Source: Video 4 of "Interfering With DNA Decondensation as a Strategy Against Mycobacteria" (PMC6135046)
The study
The authors use fluorescence and electron microscopy to examine how DNA is arranged inside mycobacteria under stress such as antibiotics or starvation, and how this relates to survival.

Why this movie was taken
It follows live Mycobacterium smegmatis (mc2 155 according to the methods) exposed to fusidic acid, an antibiotic that blocks protein synthesis. The legend says two bacteria are imaged. They were stained with the LIVE/DEAD BacLight viability kit (Syto9, green; propidium iodide, red, marks cells whose envelope has lost integrity). The frames seen show only green, a nucleic acid stain used here to follow DNA. Widefield time-lapse, deconvolved, single panel; the red square is a frame outline, not a signal. Imaging starts 5 min after the drug is added (t = 0) and runs to 38 min, one frame every 2 min. Scale bar 1 µm.

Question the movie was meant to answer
How is the DNA signal distributed inside live bacteria during fusidic acid treatment, and does that distribution change over time?

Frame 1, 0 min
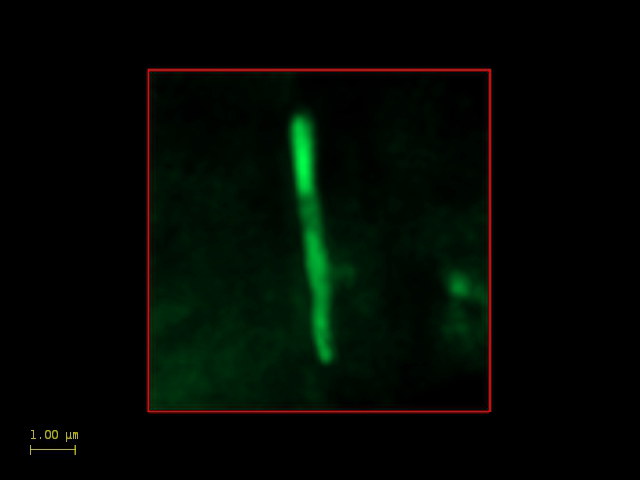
The movie follows *Mycobacterium smegmatis*, a rod that grows at its poles inside a thick, mycolic acid-rich envelope and carries a single circular chromosome folded into a nucleoid. DNA-binding proteins, supercoiling, transcription and ribosome-laden RNA all help set how far that nucleoid spreads. Fusidic acid traps elongation factor G on the ribosome and stalls translation. In *E. coli*, another translation inhibitor, chloramphenicol, compacts the nucleoid (PMC4488752), so the question is whether mycobacterial DNA also reorganises.

Five minutes into treatment, the DNA still extends along most of the bacterial length, with no tight clump or isolated focus, much as in untreated growing *M. smegmatis*, whose nucleoid spans about 80 to 90% of the cell (PMC5676037). Syto9 fills a chain about 5.5 µm long and just under half a micrometre wide: a strongly stained stretch of nearly 2 µm, a dimmer zone, then a longer, weaker stretch reaching the opposite pole. This could be two sister cells joined end to end, matching the legend's two bacteria, or one long cell with segregated nucleoids; no septum is resolved. The stronger staining may reflect denser DNA, but also greater dye entry, and Syto9 binds RNA too, which probably contributes to the diffuse signal. No propidium iodide signal is visible, but neither is any background from that dye, so its channel may not be displayed and envelope integrity cannot be judged. With no pre-drug frame, this is an early-treatment reference, not an untreated state.

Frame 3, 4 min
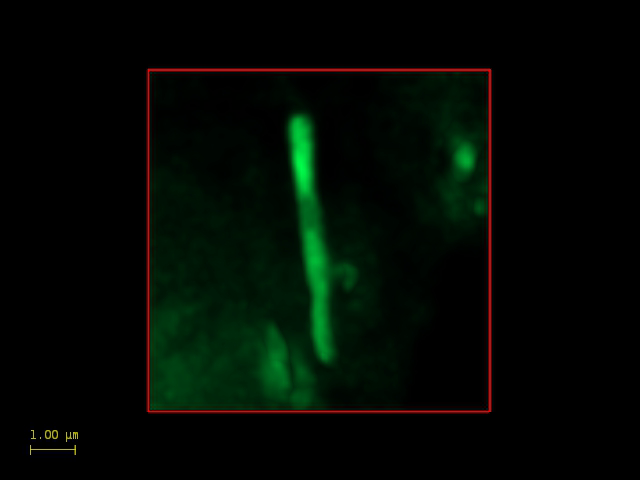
The nucleoids have not visibly condensed nine minutes into fusidic acid treatment. Syto9 still follows the same strongly stained stretch, dimmer zone and longer, weaker stretch, and the chain has neither lengthened nor bent. The brightest staining within the strong stretch sits about 0.2 µm farther from the pole, but this shift is too small to call DNA movement.

In *E. coli*, nucleoids contract within about three minutes of chloramphenicol (PMC4488752), so the lack of response here is slow by comparison. It is still plausible: the drug must first cross the mycolic acid envelope and stall enough ribosomes, and any compaction might then build up gradually as RNA, ribosomes and DNA-binding proteins redistribute. Four minutes is also short against a generation of about three hours, so the lack of elongation says nothing about whether growth has been blocked.

A faint hook beside the weaker stretch becomes clearer over these minutes and stays in place while other stained material comes and goes. It could be stained material stuck to the envelope or leaked nucleic acid; without a readable propidium iodide channel, leakage cannot be tested.

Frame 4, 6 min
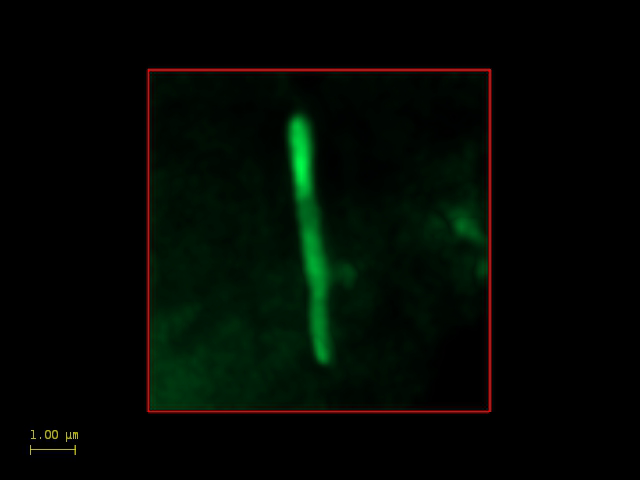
The nucleoids remain extended eleven minutes into fusidic acid treatment, so any translation block has not yet produced visible compaction. Syto9 still fills the chain from pole to pole, with the same strong stretch, dimmer zone and weaker stretch. The weaker stretch looks slightly smoother where it meets the dim zone and a little fainter toward its pole, but this is within frame-to-frame variation and does not show DNA moving.

The strong and weak stretches have kept their difference since the start, which favours a stable property of each cell or cell half, such as DNA content, packing or dye permeability, over a response to the drug under way now.

The hook beside the weaker stretch has faded, so its earlier brightening was not a lasting trend. Loosely attached material or a focus change fits better than progressive leakage from the cell.

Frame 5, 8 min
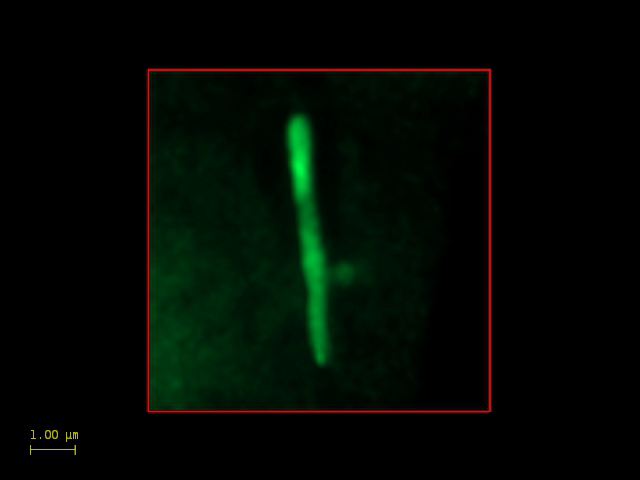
The nucleoids still show no clear condensation thirteen minutes into fusidic acid treatment. Syto9 continues from pole to pole, and the chain keeps its length and shape. The weaker stretch has a local maximum near the dim zone, but it already stood at the same place and with similar contrast at 2 and 4 min, so it is a standing unevenness in the stretch and not a new concentration of DNA. In the strong stretch, staining on the pole side is about three-quarters of the peak, against four-fifths or slightly more before. If the DNA were starting to draw together, a maximum like this would be expected to sharpen while its flanks emptied; this first dip is too small, and rests on too few frames, to count as the onset of compaction. Syto9-bound RNA could also mask a modest DNA rearrangement.

The material beside the weaker stretch now looks rounder and remains in place while other stained material at the edge of the field has gone. That persistence makes my earlier "loosely attached" too weak: it is probably held at the cell surface, with its brightness varying with focus.

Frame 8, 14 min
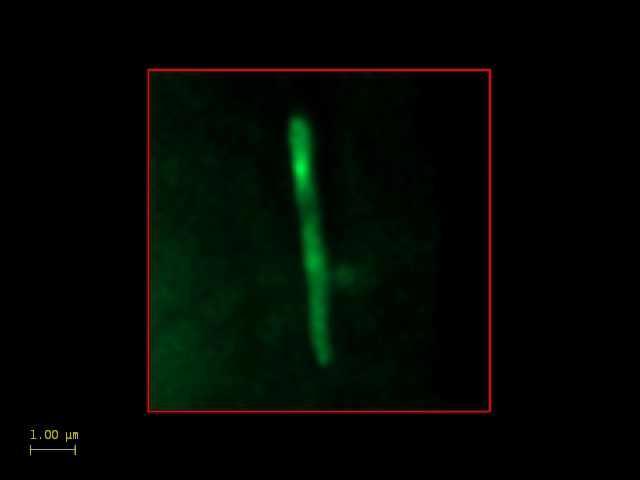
The DNA in the strongly stained stretch is beginning to draw together between thirteen and nineteen minutes into fusidic acid treatment. Staining on its pole side falls step by step relative to the peak, from about three-quarters at 8 min to roughly 0.7 at 12 min and 0.6 at 14 min. Measured at half the peak, the stretch holds near 1.7 to 1.8 µm through 12 min and then shortens to about 1.5 µm, with a bright core only about 0.4 µm long. This is the pattern I had said compaction should produce, sharpening with emptying flanks. A brighter display would not change these relative measures, although a change of focus could contribute.

The dim zone beside this stretch has become a more distinct gap, visible from 10 min onward, falling from about 40% to 30% of the strong peak. DNA withdrawing from a cell junction or from between segregated nucleoids could produce it, but still no septum is resolved. The weaker stretch keeps its local maximum without clear collapse, and staining still reaches both poles, so any reorganisation is partial. Stalled translation could probably promote this by reducing the coupling of transcription and translation that helps keep the nucleoid spread, but RNA redistribution could look similar.

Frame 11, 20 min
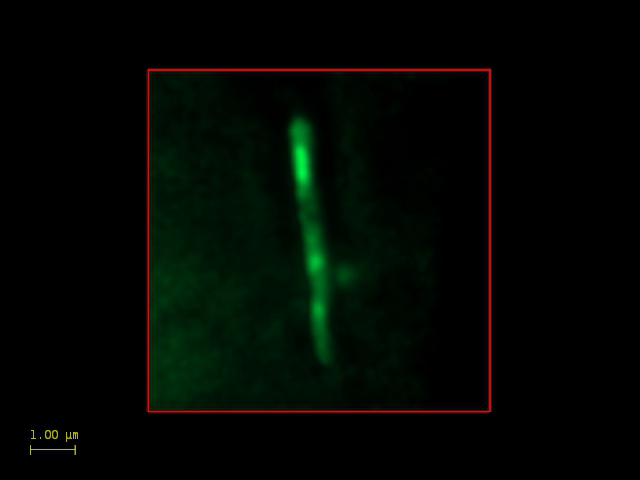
The DNA is now reorganising in both stretches twenty-five minutes into fusidic acid treatment. In the strong stretch, the Syto9 peak persists in every frame. Its half-height length holds near 1.4 µm, while its dense core grows from about 0.4 µm to 0.7 to 0.9 µm by 20 min, forming a rod narrower than the cell, as the polar end dims relative to it. In the weaker stretch, the local maximum that has been present since the first minutes tightens into a compact focus without moving, so DNA probably gathers around a place that was already denser. A second focus, about 1 µm nearer the pole, is hinted at from 16 min but clear only at 20 min and needs confirmation.

Rescaling to the brightest peak would not sharpen the weaker stretch, though better focus could contribute. Separate foci suggest DNA gathering at several sites, perhaps within one chromosome or two segregating copies, rather than one collapse. Diffuse staining still reaches both poles and probably includes RNA.

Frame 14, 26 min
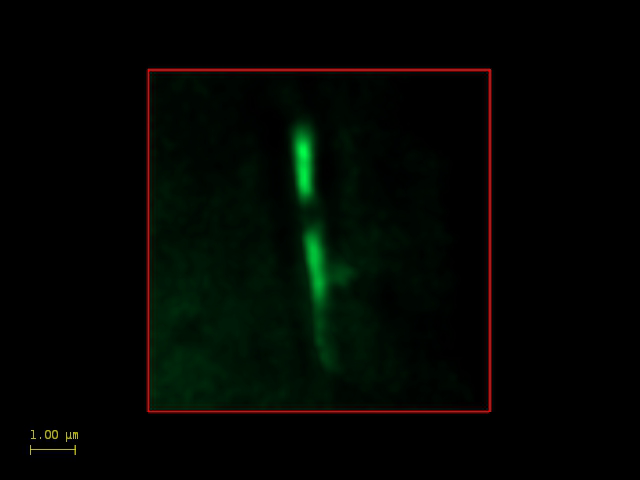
The nucleoid of the weaker stretch gathers into one rod between twenty-seven and thirty-one minutes of fusidic acid treatment. The second Syto9 focus, which needed confirmation, is still about 1 µm from the first at 22 min and about 0.7 µm away at 24 min, the first focus having stayed in place. By 26 min the dark interval between them has filled in, leaving one connected rod about 1.5 µm long, still with a shallow dip between two lobes, while the polar third dims. My "several sites rather than one collapse" therefore described an intermediate: the clumps probably belonged to one connected nucleoid or two neighbouring copies, though redistribution without clump movement is possible.

The strong stretch also ends as a rod, about 1.4 µm long and likewise two-lobed. Its earlier dense core has broadened, while its polar end has drawn in by about 0.1 to 0.2 µm, so the signal evens out within the rod as its margins empty. Both rods face a darker gap, now only about a tenth of the strong peak, consistent with DNA retreating from a junction, though no septum is resolved. Faint staining still reaches the weaker pole, so the DNA has contracted without the cell shortening. Continued loss of translation-linked tethering, with crowding or DNA-binding proteins bundling DNA, could explain this.

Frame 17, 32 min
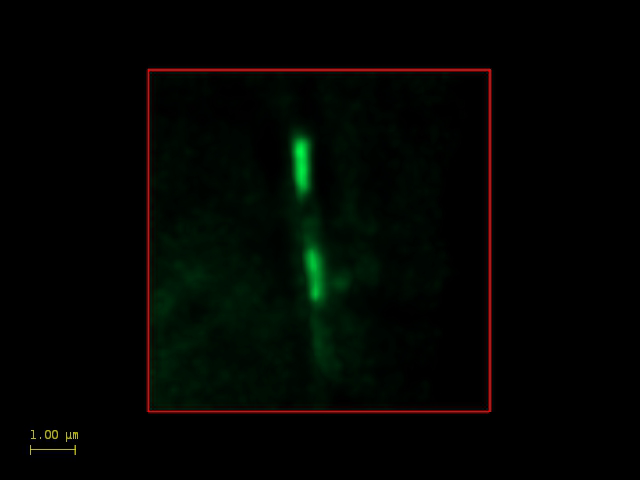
The two nucleoids keep shortening between thirty-one and thirty-seven minutes of fusidic acid treatment, now by drawing in their ends. The strong rod goes from about 1.4 to 1.2 µm and the weaker one from about 1.5 to 1.2 µm. Much of the weaker rod's change comes by 28 min, while the strong rod shortens more steadily, and the edges become crisper. Sharper focus could add to that crispness. The whole chain, with its attached spot, also begins to slide along its length by one to two tenths of a micrometre. Allowing for that, the weaker rod draws in by about 0.2 µm at each end, whereas the strong rod withdraws mainly from the side facing the gap. Each rod keeps its two lobes.

Faint staining remains between the rods, probably RNA-rich cytoplasm that the DNA has vacated. It reaches toward the strong rod and ends at a narrow darker band, so the junction may lie there and not midway across the gap; no septum is resolved. If so, the weaker nucleoid would lie nearer that junction than its free pole, with dim cytoplasm on both sides.

Both nucleoids shrink together without shortening of the weaker cell, which favours internal packing, perhaps as translation-linked tethering fades and DNA-binding proteins bundle DNA, over cell collapse.

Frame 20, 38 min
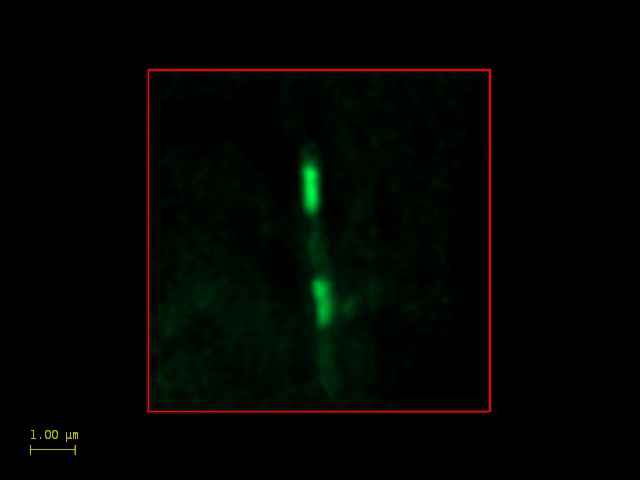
The nucleoids keep compacting, more slowly, as two dense rods between thirty-seven and forty-three minutes of fusidic acid treatment. Each Syto9 rod falls from about 1.2 µm to just over 1.0 µm. The loss of 0.1 to 0.2 µm is small, but it runs in the same direction in both rods, so the movie ends without a clear plateau. The whole chain drifts about half a micrometre along its length together with its attached spot, so that travel is not DNA segregation.

Dim cytoplasm now shows as a small cap beyond the strong nucleoid at its pole, as it already does around the weaker one. Between the rods, faint staining runs continuously to the strong nucleoid from 36 min, so the darker band I suggested as a junction was probably not a reliable marker.

The slowdown may mean that packing by DNA-binding proteins and crowding is approaching a new balance, with translation-linked expansion probably reduced, but a longer recording would be needed to see it reached. The persistent diffuse staining is compatible with cytoplasm retained around the DNA. Without an untreated control or washout, the movie shows neither drug specificity nor survival.

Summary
In *M. smegmatis*, a single circular chromosome is folded into a nucleoid. Its spread is balanced between transcription-linked and translation-linked expansion and packing by crowding, supercoiling and DNA-binding proteins. Fusidic acid traps elongation factor G on the ribosome, which probably tips this balance toward packing. From 0 to 6 min (drug plus 5 to 11 min), Syto9-stained nucleic acid filled a 5.5 µm chain, as a strong stretch of nearly 2 µm and a weaker one of about 3 µm. From about 8 to 14 min the strong stretch progressively lost its polar flank and sharpened, and by 20 min the weaker one held separate foci. By 26 min the foci had joined and each nucleoid was a rod of about 1.4 to 1.5 µm. The rods then shortened to about 1.2 µm by 32 min and, more slowly, to just over 1.0 µm by 38 min, without a clear plateau. The chain kept its length while drifting, and diffuse staining, probably RNA-rich cytoplasm, remained around the rods. This favours internal compaction over cell shrinkage. No propidium iodide signal or background is visible, so that channel may not be displayed and envelope integrity cannot be judged.

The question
The DNA signal begins spread along the bacteria and ends concentrated in two dense, separate rods, so its distribution clearly changes. Frames at 0 and 6 min show the extended state, 14 min the early sharpening, 26 min the gathered rods and 38 min their most compact form. The movie answers the descriptive question clearly for these two nucleoids, but only partly overall. It has no pre-drug frame or untreated, equally illuminated control, so it cannot attribute the change to fusidic acid. Syto9 also binds RNA, and nothing here reports membrane integrity, recovery or long-term survival. No septum was resolved, so "two bacteria" rests on the legend.

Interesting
1. The weaker nucleoid gathered around a place that was already slightly denser within the first minutes. A second focus, about 1 µm nearer the pole, then came within 0.7 µm of it in one two-minute step before the two joined into a still two-lobed rod. Local anchoring, perhaps through ParB-bound origins and polar proteins, may hold one site while another is released. I am fairly sure of the sequence, but confidence in anchoring is low. Tracking labelled origins and termini with a membrane marker would test this.

2. The nucleoids started with different lengths and staining yet ended at nearly the same length. Packing may approach a common limit, or the cells may carry similar DNA amounts but differ in dye entry or RNA. I am fairly sure of the convergence in this pair, but not of its cause. A DNA-specific reporter, genome-copy counting and many cells would separate these possibilities.

3. Compaction came late and ended in rods. In *E. coli*, chloramphenicol contracts nucleoids along the cell within minutes (PMC4488752), whereas here clear sharpening took over ten minutes of drug. Slow drug entry, or a different balance of tethering and packing, could explain the delay; DNA-binding proteins may bundle the DNA lengthwise, or the narrow cell may impose the shape. I am sure of the timing and shape in this pair at this resolution, but the mechanism is a guess. Direct measurement of translation, electron microscopy, mutants lacking candidate packing proteins, and cells of altered width could distinguish them.

